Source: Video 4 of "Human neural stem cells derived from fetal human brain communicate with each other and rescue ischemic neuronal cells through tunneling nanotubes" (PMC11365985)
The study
The authors grow non-immortalized human neural stem cells (hNSCs) from fetal brain tissue, as floating 3D clusters (neurospheres) or as 2D cultures. They ask whether these cells form tunneling nanotubes, which are long, thin, F-actin-containing membrane bridges between distant cells, and what role these might have.

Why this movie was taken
It is part of the description of cells migrating from whole, live, untreated neurospheres seeded on Cultrex-coated glass. The neurosphere was stained for F-actin and mitochondria and filmed by live fluorescence microscopy about 3 h after seeding. There is one panel. Colours are not labelled; from the dyes listed, green is probably F-actin (CellMask Green Actin) and red probably mitochondria (MitoTracker Red CMXRos, whose uptake depends on membrane potential); yellow is overlap. The methods give 5–7 s between images for mitochondrial imaging, but the interval for this file is not stated. No clock or scale bar is visible in the frames supplied.

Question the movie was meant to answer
During neurosphere migration, are there thin connections between cells, how do they behave over time, and do they contain F-actin or mitochondria?

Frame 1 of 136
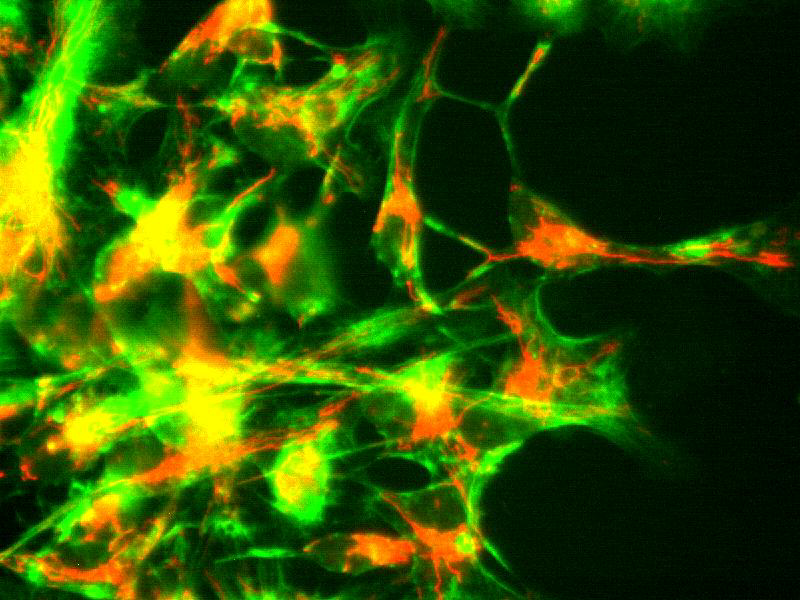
Human neural stem cells are leaving the neurosphere, the dense, overlapping mass on one side, and spreading onto the Cultrex-coated glass. Migrating cells generally push out actin-driven protrusions, grip the matrix and pull the soma forward with actomyosin, while mitochondria travel mainly along microtubules, which are unstained here. Cells that separate can stay joined by membrane threads, and the movie asks whether such bridges persist, and whether they carry F-actin or mitochondria.

About 3 h after seeding, migration is already under way. The outermost cell is strongly polarised: MitoTracker-positive mitochondria crowd its soma and line a long process that runs into cell-free space and out of the imaged area, so they had membrane potential when they took up the dye. Concave F-actin-rich edges between neighbouring cells suggest cortex under tension.

Thin links already span the gaps. One three-way, F-actin-positive thread joins the outermost cell, an elongated neighbour and a process from above; the thicker upper process contains mitochondria, while the thin arms carry almost none beyond one faint speck just below the junction. A second, shorter branched process has mitochondria through its stem and past the fork, filling nearly half of the upper arm that touches the neighbour. These could be tunneling nanotubes, but also retraction fibres or ordinary branched protrusions; a single frame cannot show whether they are open-ended, lifted off the matrix, or transporting anything.

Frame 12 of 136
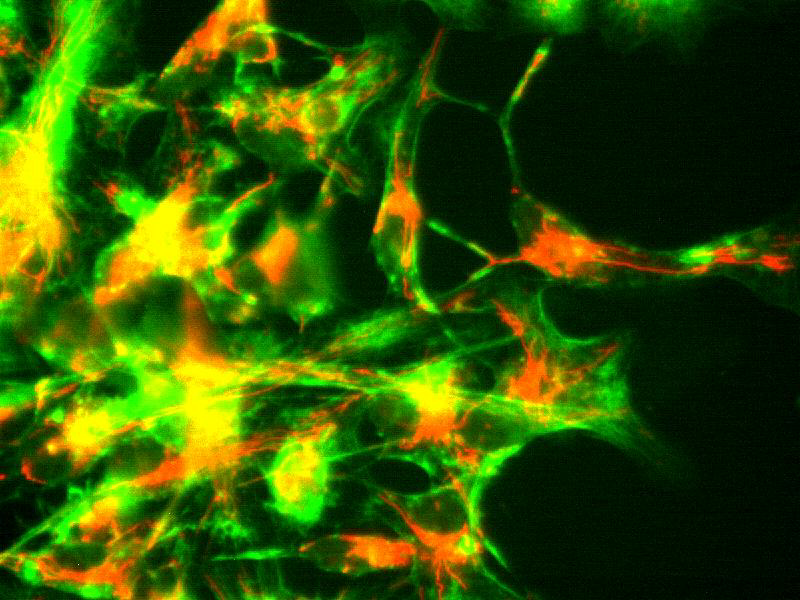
The outermost cell is creeping away from the neurosphere while its bridges hold, and its rear appears to be under tension. Its mitochondria-packed soma has advanced slightly, but the fork of the lower process has barely moved, so the mitochondria-containing stem between them looks a little longer. The soma's upper corner has also narrowed and drawn back from the three-way thread, leaving a small MitoTracker-positive spot at the thread's base. That spot could be a mitochondrion entering the thread or simply one left behind as the cytoplasm withdrew; it has not travelled along it.

The bridges are thinning at their ends. The thread's arm toward the elongated neighbour has gathered into a small F-actin bead, from which only a finer strand continues to the junction, and the fork's upper arm is narrowing where it meets that neighbour's soma. Mitochondria in this arm have begun to draw back toward the fork, away from the neighbour. Stretching between separating cells favours bridges drawn out by migration, though retraction fibres remain possible. Along the leading process, mitochondria form a more distinct filament, consistent with movement on microtubules, without clear net transport between cells.

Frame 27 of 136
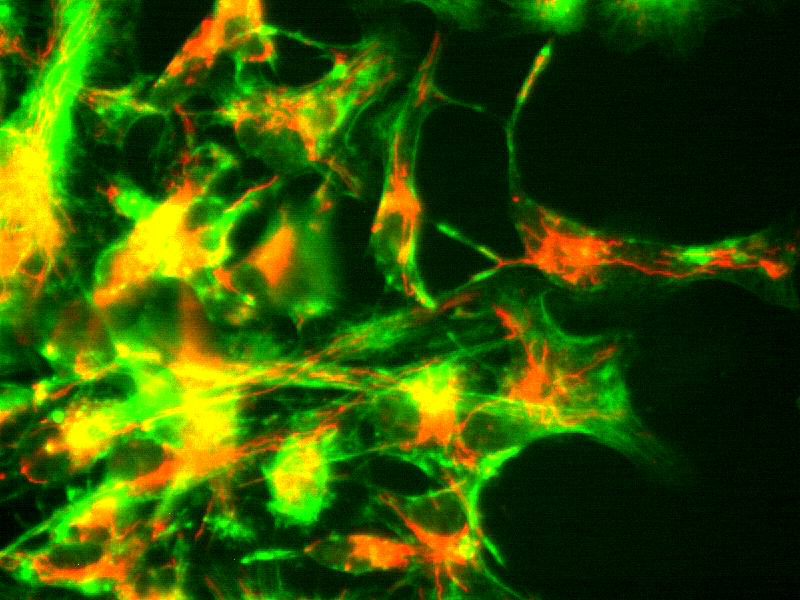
The outermost cell's links to the elongated neighbour are stretching into very fine tethers rather than breaking as the two separate. The three-way thread's side arm now ends in a bead, but a faint F-actin strand still runs from it to the junction, where the thread remains bent toward the neighbour, so the strand probably still pulls. The fork's upper arm has come away from the neighbour's soma as a thick, blunt end with a short, fine strand bridging the new gap. Cytoplasm and F-actin seem to drain out of the stretched part, leaving a narrow membrane tube or fibre. Tunneling nanotubes can form in this way, when touching cells move apart [PMC13237313], but so can retraction fibres. A fine F-actin thread below the neighbour's foot has lost its visible upper connection.

The mitochondrial spot at the thread's base has moved with the retreating soma corner, which argues against entry into the thread. In the fork's upper arm, mitochondria have withdrawn further toward the stem, away from the neighbour, without visible transfer. In the soma they spread into a more open, filamentous network. A faint F-actin sheet is also widening along one side of the cell's neck, so the cell is probably spreading sideways while its rear comes in.

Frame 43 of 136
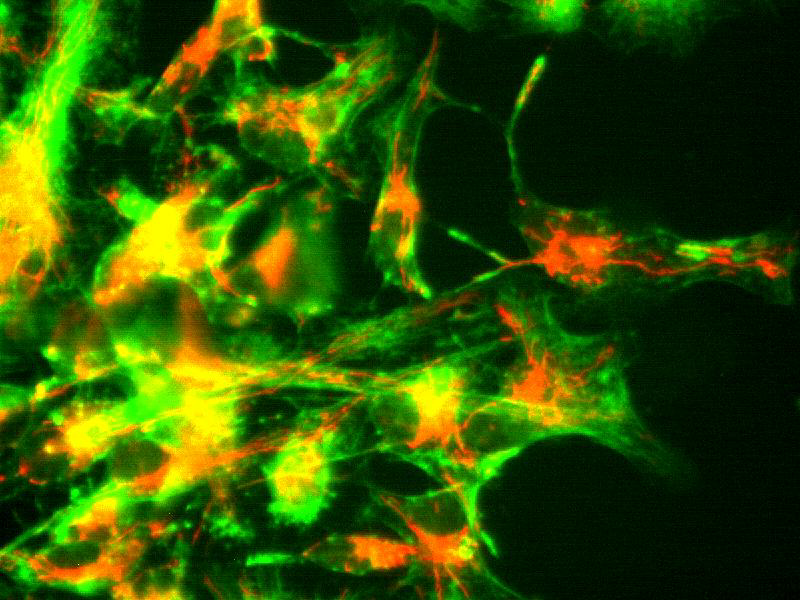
The outermost cell is reeling in its extensions, and the process from above now looks like one of its own rather than an arm of a distant cell. Its upper tip has drawn away from the cells beyond it, trailing a fine strand back to them, while the mitochondria inside have moved down with the whole segment. F-actin marks and the faint MitoTracker speck in the thin thread below slide toward the soma together. That is retraction of a process with its contents, not delivery of mitochondria along a bridge.

The lower fork's upper arm has shortened slightly, probably through actin disassembly and cortical contraction. Its gap from the elongated neighbour has widened by more than half, yet a thin, straight F-actin strand still spans it. The three-way thread also stays bent where the side arm's strand meets it. Both connections therefore persist as tethers. The neighbour's foot has begun to lift from the lower arm.

Mitochondria in the fork's upper arm have drawn back further and now reach less than a third of the way along it, with no visible transfer to the neighbour. At the other end, the leading margin has come into view as it pulls back a little, so the cell is contracting from both ends.

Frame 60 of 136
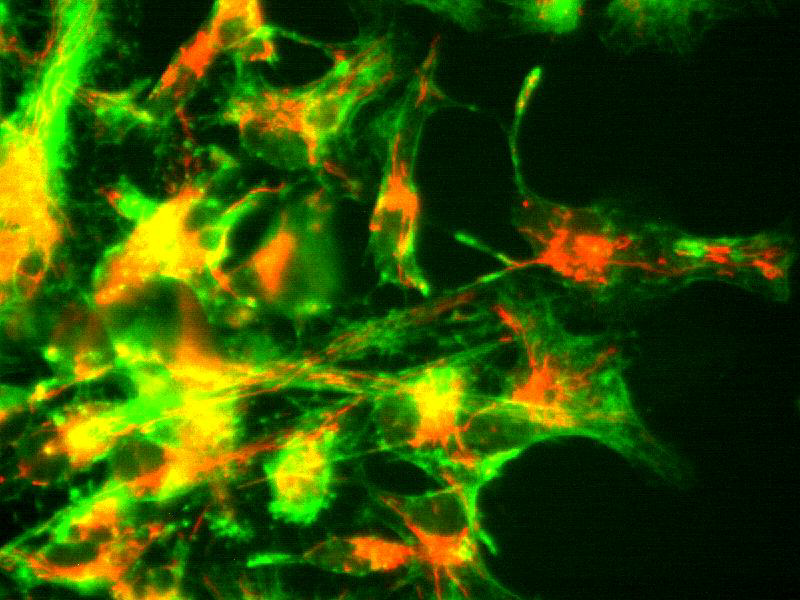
The outermost cell has finished most of its reeling-in: its thread and upper process kept sliding toward the soma until shortly before this frame and then nearly stopped. The upper process now ends in a thicker, F-actin-rich bulb with its mitochondria inside, tied by a fine strand to the cells beyond. The leading margin has drawn back slightly, so the cell has shortened rather than advanced.

Both links to the elongated neighbour survive as hair-thin F-actin strands. The strand from the fork's upper arm is straight and has lengthened, as expected of a tether under tension, while the arm keeps nearly the same length and moves with the soma. The side-arm strand is bowed, so it may be slack or touch the matrix. The neighbour's foot has pulled away from the lower arm, leaving thin retraction fibres fixed in place below it.

Mitochondria in the soma are gathering more compactly, but their filament through the neck is still traceable. The spot at the thread's base stays with the soma corner, and the arms show no transfer. A faint F-actin sheet now flanks the neck on both sides, with puncta appearing in it. It is probably a spreading lamella with adhesions, though focus settling nearer the glass could add to this.

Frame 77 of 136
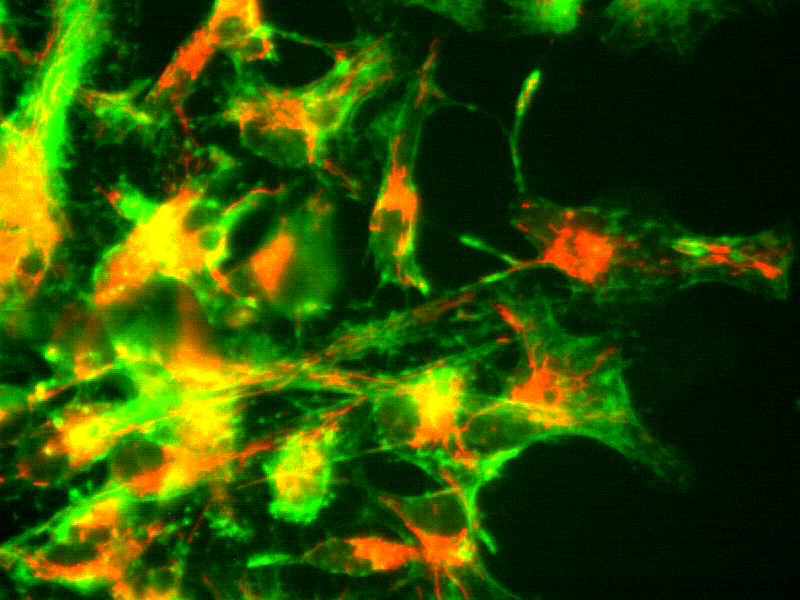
The outermost cell now hardly changes length and instead compacts inside and spreads at its flanks. Its mitochondrial cluster has drawn together, covering about a tenth less area, while its leading end has stayed in place, probably because actomyosin contracts the cell body against firm front adhesions. The F-actin sheet beside the neck is more distinct and carries more puncta, which fits a thin lamella attaching to the matrix, although focus close to the glass would also sharpen them. The upper process comes in only slightly, with its mitochondria inside.

Both fine strands to the elongated neighbour remain. The fork's upper arm keeps its length and moves slightly outward, so its tether lengthens a little and its F-actin signal weakens. The side-arm strand still meets the thread at a small pointed junction. The lower arm lines up with a long strand running back toward the neurosphere that contains F-actin and mitochondria, so it is probably the cell's own trailing process rather than a bridge to the neighbour's foot, although overlapping processes leave this uncertain.

The mitochondrial filament between soma and leading process brightened briefly mid-interval, then dimmed, consistent with local rearrangement or focus change. No mitochondrion visibly crosses between cells.

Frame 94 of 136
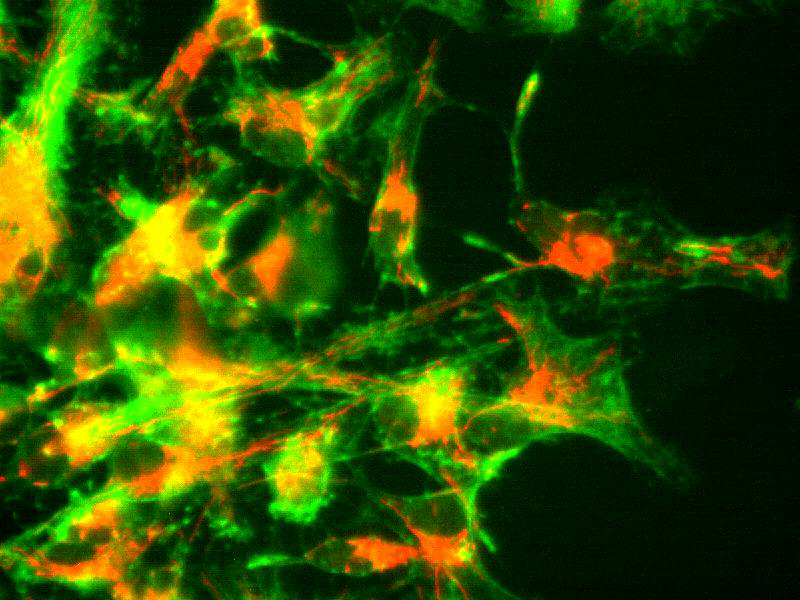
The outermost cell has almost stopped moving and is now mainly reorganising inside. Its mitochondria have gradually drawn into a rounder, tighter cluster on the front side of the soma, leaving an oval, mitochondria-poor area behind it that is probably the nucleus: in the phase-contrast view of the same field (Supplementary Video 3) it holds dark, nucleolus-like granules. A second rounded, mitochondria-poor body lies beside it and could be another nuclear lobe, a second nucleus or an overlapping cell. Microtubule motors gathering mitochondria beside the nucleus, or slow contraction of the cell body, could both produce the clustering. Some mitochondria still form a thin line through the neck into the leading process, whose end remains fixed. F-actin puncta in the sheet around the neck increasingly stay in the same places, as adhesions would.

The links are nearly stable. The fork's upper arm keeps its length and shifts outward only slightly; its tether to the elongated neighbour is fainter in F-actin but still continuous in phase contrast. The side-arm strand also holds. The mitochondria-containing stem still runs smoothly into the strand leading back toward the neurosphere, supporting a trailing process of this cell, although overlap hides its origin. Thin connections can therefore outlast separation, without evidence of exchange.

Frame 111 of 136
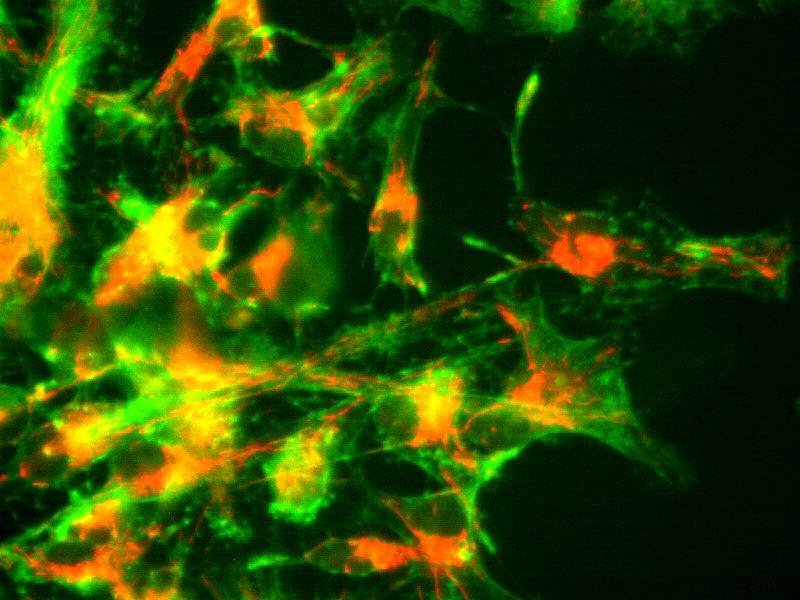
The outermost cell has nearly settled, and its clearest activity is now inside. A mitochondrial filament has extended from the front of the perinuclear cluster toward the leading process, so the inward gathering described earlier has partly given way to local redistribution, probably along microtubules. The cluster itself stays compact, and the leading tip does not advance. F-actin puncta over the flattened region ahead of the soma and beside the neck largely keep their positions, which favours small adhesions over moving ruffles or vesicles, although no adhesion marker is present and a slight focus change would also sharpen them.

The thin links hold their shape. The upper process and its thread barely move, with the mitochondrial spot still at the soma corner. The side-arm strand still joins the thread to the elongated neighbour. The tether from the fork's upper arm has almost faded from the F-actin signal, by more than dye bleaching explains, yet it still spans the gap in phase contrast, so the membrane link outlasts most of its detectable actin. Mitochondria remain in the stem without visible passage to another cell. With little further separation, the cell probably puts less strain on these extensions, so their persistence here says more about mechanical stability than about exchange.

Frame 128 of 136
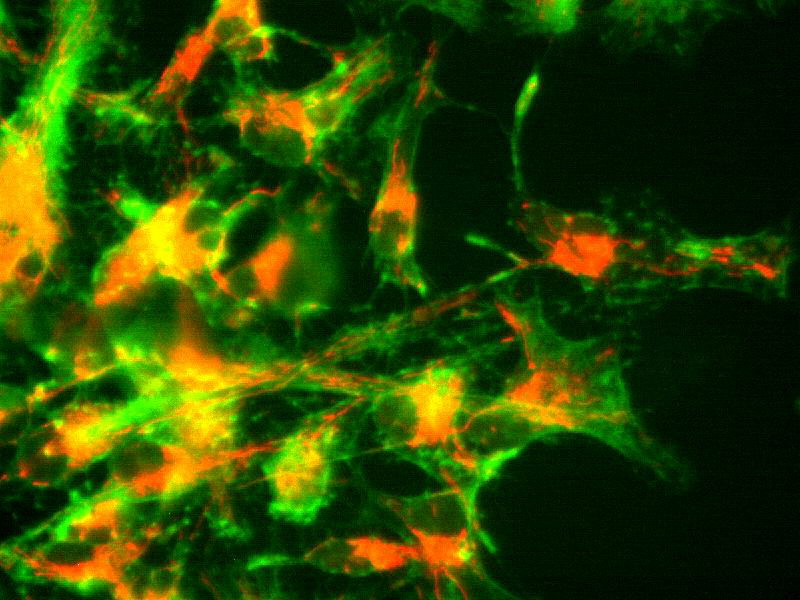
The outermost cell has reached a near standstill: soma, leading tip and extensions hold their positions, so traction at the front and tension at the rear are probably close to balance. The upper process and its thread barely shift. The fork's upper arm keeps its length, and its tether to the elongated neighbour, now at the limit of detection for F-actin, is still continuous in phase contrast. The side-arm strand remains visible in F-actin. The two cells thus stay linked by fine strands while neither moves.

Only the mitochondria rearrange noticeably, and little. The filament reaching forward from the perinuclear cluster stays attached and keeps a similar length, bending and dimming as it does so, while a short spur on the cluster's other side has been drawn in or has left focus. This is local movement rather than sustained transport toward the tip. In the leading process, mitochondria persist as short segments, and a thin line still crosses the neck.

The fork's stem and trailing strand still contain MitoTracker signal, and the spot at the thread's base remains at the soma corner. Mitochondria thus occupy the thicker extensions, but none visibly passes into another cell.

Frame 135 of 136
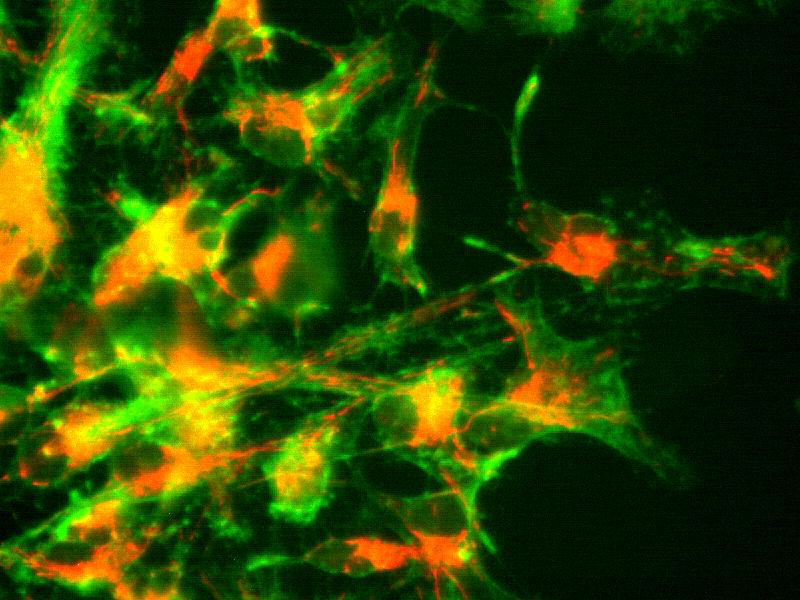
The outermost cell remains anchored, and only its mitochondria visibly rearrange. The forward filament that joined the perinuclear cluster at the start of this interval has separated from it, leaving a short piece between soma and leading process. Fission, or movement along microtubules partly out of focus, could explain this. It is again local, with no sustained movement toward the tip.

The extensions hold their positions. The upper process, its thread and the fork's upper arm keep their F-actin, and the fine side-arm strand still runs from the elongated neighbour's projection to the thread. The fork arm's tether is barely detectable in F-actin but still spans the gap in phase contrast. The flattened cell below also keeps its concave, F-actin-rich edge, consistent with steady cortical tension.

Over the whole movie, thick F-actin-containing links drew back as the cells separated but stayed joined to the neighbour by hair-thin strands. Mitochondria occupied the thicker parts and, in the fork's upper arm, withdrew toward their own cell; none visibly crossed between cells. Whether any link was an open-ended tunneling nanotube remains unresolved.

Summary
Human neural stem cells leave the neurosphere by adhering to Cultrex and extending F-actin-rich processes; actomyosin probably supplies the pulling force. No clock is visible; at the methods' 5–7 s per image, which is unconfirmed for this file, the 135 usable frames (the last is blank) would span about 11–16 min, starting about 3 h after seeding.

At frame 1, a polarised outermost cell was linked to an elongated neighbour by a three-way thread and a branched process. Its soma moved outward and its upper process was reeled in with mitochondria inside, mostly before about frame 55, while the leading margin drew back slightly; the cell shortened rather than advanced. As it pulled away, the thick parts of three extensions withdrew and fine strands were left spanning the gaps. The lower stem aligned with a strand running toward the neurosphere, probably a trailing process. From about frame 60 the cell nearly stopped, its mitochondria gathered into a compact cluster beside the probable nucleus, and an F-actin sheet with puncta became distinct around its neck.

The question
Yes in part. Thin, F-actin-containing links spanned gaps between cells (frame 1). They were dynamic but did not visibly break: by frame 27 two had thinned to fine strands between bead- or bulb-like ends and the neighbour, and a third strand tied the upper process to the cells beyond by frame 43. The side-arm strand stayed visible in F-actin to frame 135. The fork-arm strand lost most of its F-actin signal by about frame 111, yet remained continuous in the phase-contrast view of the same field (Supplementary Video 3). Mitochondria occupied the thicker segments; in the fork's upper arm they withdrew from nearly half its length to about a quarter by frame 60, away from the neighbour. A single faint MitoTracker speck in the thin thread moved with the thread's F-actin, so it was carried rather than transported. No mitochondrion visibly crossed between cells, though 2D overlap cannot exclude transfer. Bridges drawn out as cells separate fit the cell-dislodgement route proposed for tunneling nanotubes [PMC13237313], but the movie cannot show whether any was open-ended or off the substrate, so retraction fibres and ordinary processes remain possible.

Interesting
1. The outermost cell's mitochondria changed from a spread network (frame 27) to a compact perinuclear cluster (frames 77–135), while the filament through the neck dimmed after about frame 60 and only partly recovered. This could accompany slowing migration, or reflect light or dye stress: illuminating MitoTracker Red CMXRos depolarised mitochondria in another human cell line [PMC6009383]. The change is clear, the cause uncertain. Test with lower light, a potential-independent mitochondrial reporter and tubulin labelling.

2. Thick, F-actin-rich ends formed on the upper process and the fork's upper arm, each continuing as a hair-thin strand, and the fork strand outlasted most of its F-actin signal. This looks like cytoplasm and actin draining back from a stretched membrane tube. Confidence is high for the strands, moderate for the mechanism. Test with single-cell membrane labelling, dye exchange between the cells and correlative electron microscopy.

3. An F-actin sheet with puncta emerged around the neck and flattened front (first signs by frame 27, puncta clear from frame 60) as the cell stopped moving, and the later puncta largely kept their positions. They could be adhesions in a spreading lamella, or become visible through a focus change toward the glass. The appearance is clear, the identity unknown. Test with paxillin and LifeAct under TIRF, with focus lock.

